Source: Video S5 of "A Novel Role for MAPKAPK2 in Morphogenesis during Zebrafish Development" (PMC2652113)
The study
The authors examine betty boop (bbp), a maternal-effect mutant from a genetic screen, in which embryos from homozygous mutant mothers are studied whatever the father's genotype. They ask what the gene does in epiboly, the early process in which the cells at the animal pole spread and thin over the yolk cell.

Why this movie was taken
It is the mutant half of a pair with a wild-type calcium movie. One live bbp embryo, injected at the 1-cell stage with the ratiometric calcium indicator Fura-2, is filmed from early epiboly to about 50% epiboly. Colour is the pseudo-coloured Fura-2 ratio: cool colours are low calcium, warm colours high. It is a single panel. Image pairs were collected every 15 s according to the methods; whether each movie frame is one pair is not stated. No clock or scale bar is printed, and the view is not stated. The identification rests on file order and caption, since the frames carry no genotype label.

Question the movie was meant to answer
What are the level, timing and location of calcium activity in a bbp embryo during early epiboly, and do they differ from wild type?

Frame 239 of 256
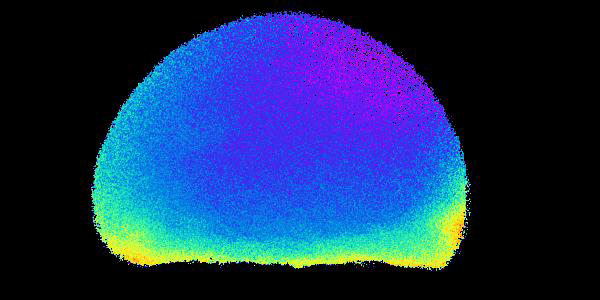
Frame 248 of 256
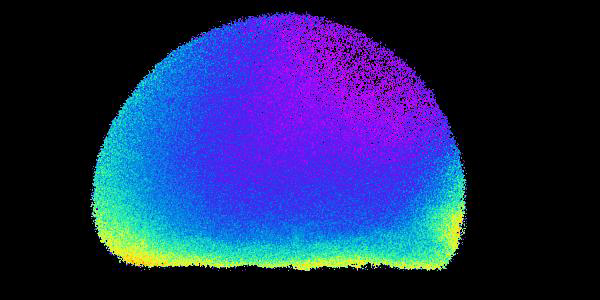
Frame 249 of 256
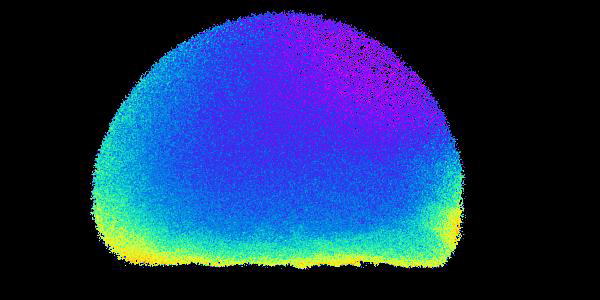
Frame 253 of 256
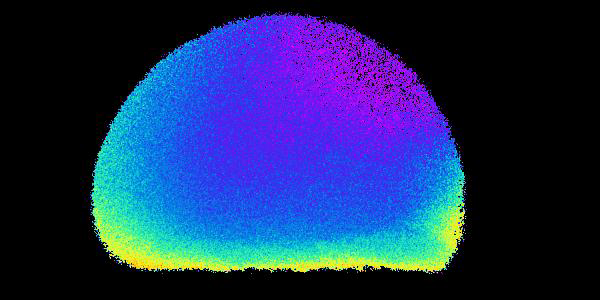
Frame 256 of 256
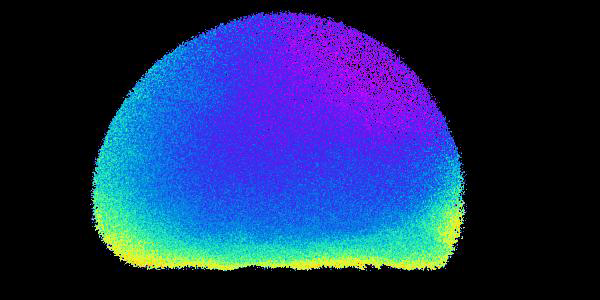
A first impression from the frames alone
A discrete burst of several minutes confined to one marginal stretch, independent of the neighbouring hotspot. Seen: this stretch is moderate at 226, near the top of the scale at 234, partly settled at 239 and back to its earlier level by 248. The outline hardly changes and the hotspot does not surge. The frame-by-frame notes give a sharp rise at 231 and a plateau to 237. Inference: the margin contains separately excitable domains, perhaps stretches of YSL, so contraction could be triggered in sectors rather than around the whole ring. The stable geometry makes this the marginal event least easily explained by tilt.

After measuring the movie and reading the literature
A brief, local calcium-signal flare at the margin
In one mutant fish embryo, a short stretch of the edge where the cell cap meets the yolk showed one brief rise in the calcium signal, lasting about ten frames, while the hot spot beside it stayed level; what caused it and which layer it came from are untested.

What could not be tested comes first. The movie gives only a pseudocoloured ratio, so the two raw wavelengths cannot be compared; there is no YSL or myosin label and no second mutant calcium film. Cause, tissue layer and any role in contraction are therefore open.

What is seen is one event in one embryo. Between the flat central margin and the lower-right hotspot, a stretch about 75 px wide turns from green-yellow to orange-red at frames 231-232, holds to 237 and fades by about 240-244. Of 13 equal margin segments, 3 adjacent ones show the transient at that time and 10 do not. At fixed pixels the hue index goes from about 0.5 to 0.71 and back to 0.45-0.52. At 15 s per frame, which is assumed, that is two to three minutes.

The first reader's two supporting points fare differently. The hotspot does stay level, 0.787 before and 0.784 at the peak, though the burst touches its flank. The part nearest the hotspot rises last, not first, which speaks against simple spread from it. But the outline is not still: the edge creeps outward and its ragged rim fills in during frames 227-234. That change stays, whereas the colour returns, and the colour change would need 8-18 px of shift where 2-3 px occurred. Movement may account for the weaker lasting step further left. The almost simultaneous onset would also suit a mechanical change, and a tilt out of the image plane is not excluded.

In wild type, 0 of 19 margin tiles show anything similar, and bursts added artificially are recovered. That is one film, lower on the colour scale. Within the mutant film two other segments pass the same threshold at frames 34-38, beside a notch in the outline, so the measure is not specific to this event.

The paper already says that bbp embryos have ectopic calcium release that rises with time and is high at the margin. Figure 4, the one calcium figure, marks interior sparks and sums an hour without time; Figures 2 and 3 show no calcium. A review that I opened describes massive YSL calcium release with early ring contraction after nrz knockdown, and margin-wide waves in normal epiboly. What is left as new is small: the timing and extent of one short burst beside a steady hotspot. It is most likely a further instance of known ectopic marginal calcium release. Separate excitable domains remain a hypothesis.

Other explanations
1. Margin movement, tilt or thickness changing the ratio. For: edge creep and rim fill-in from about 227-234; shimmying reported in bbp; a lasting weaker step at x 290-370; half-rise within about 0.4 frame across x 370-443. Against: the signal reverses and the edge does not; 8-18 px needed, 2-3 px seen. An out-of-plane tilt that leaves the outline unchanged is not excluded without the raw channels. About 20%.

2. Spread from the hotspot rather than a separate site (still calcium). For: the two touch. Against: hotspot flat, and the bin nearest it (x 430-443) reaches half-rise last, 231.6 against 231.2 for x 385-430. This reverses my first impression from a check that the hotspot side led. With one sample per frame the order is weak evidence.

3. Edge threshold or mask artefact. Against: present well inside the rim and in always-valid rows. About 3%.

4. Lamp flicker or display scaling. It exists but is global. About 2%.

5. Local damage or leak. Recovery argues weakly against it; not testable. About 5%.

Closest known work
Nearest: PMC2652113 (source, opened). Same: ectopic calcium release in bbp, increased at the margin. New here: only the timing and extent of one short burst in one stretch beside a steady hotspot.

PMC4632309 (review, opened): nrz knockdown gives massive YSL calcium release and premature ring contraction; calcium waves travel the whole margin in epiboly. Differs: not a local burst that recovers.

PMC9688842 (opened): voltage transients in YSL and EVL, dominant at the margin in gastrulae. Differs: voltage, not calcium.

Not read: primary calcium-wave papers cited by the source; one id tried from memory (PMC15604) was not in the open collection, and the searches did not return them.

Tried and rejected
Edge threshold and global flicker: rejected. In-plane shift: disfavoured by size and one-way motion; out-of-plane tilt not excluded. Travelling wave: not supported, since half-rise is within about 0.4 frame over x 370-443 with no consistent order; the 1-3 frame lag inward could be scatter or a growing source. Spread from the hotspot: the nearest bin rises last, so my earlier statement that the hotspot side leads is withdrawn. Repeats in the same stretch (1-20, about 90-190): slow, and the fall lies at the cut, so not counted. Positive controls: the search recovers bursts injected into WT and, at 0.03, an interior bbp spark near frame 98.

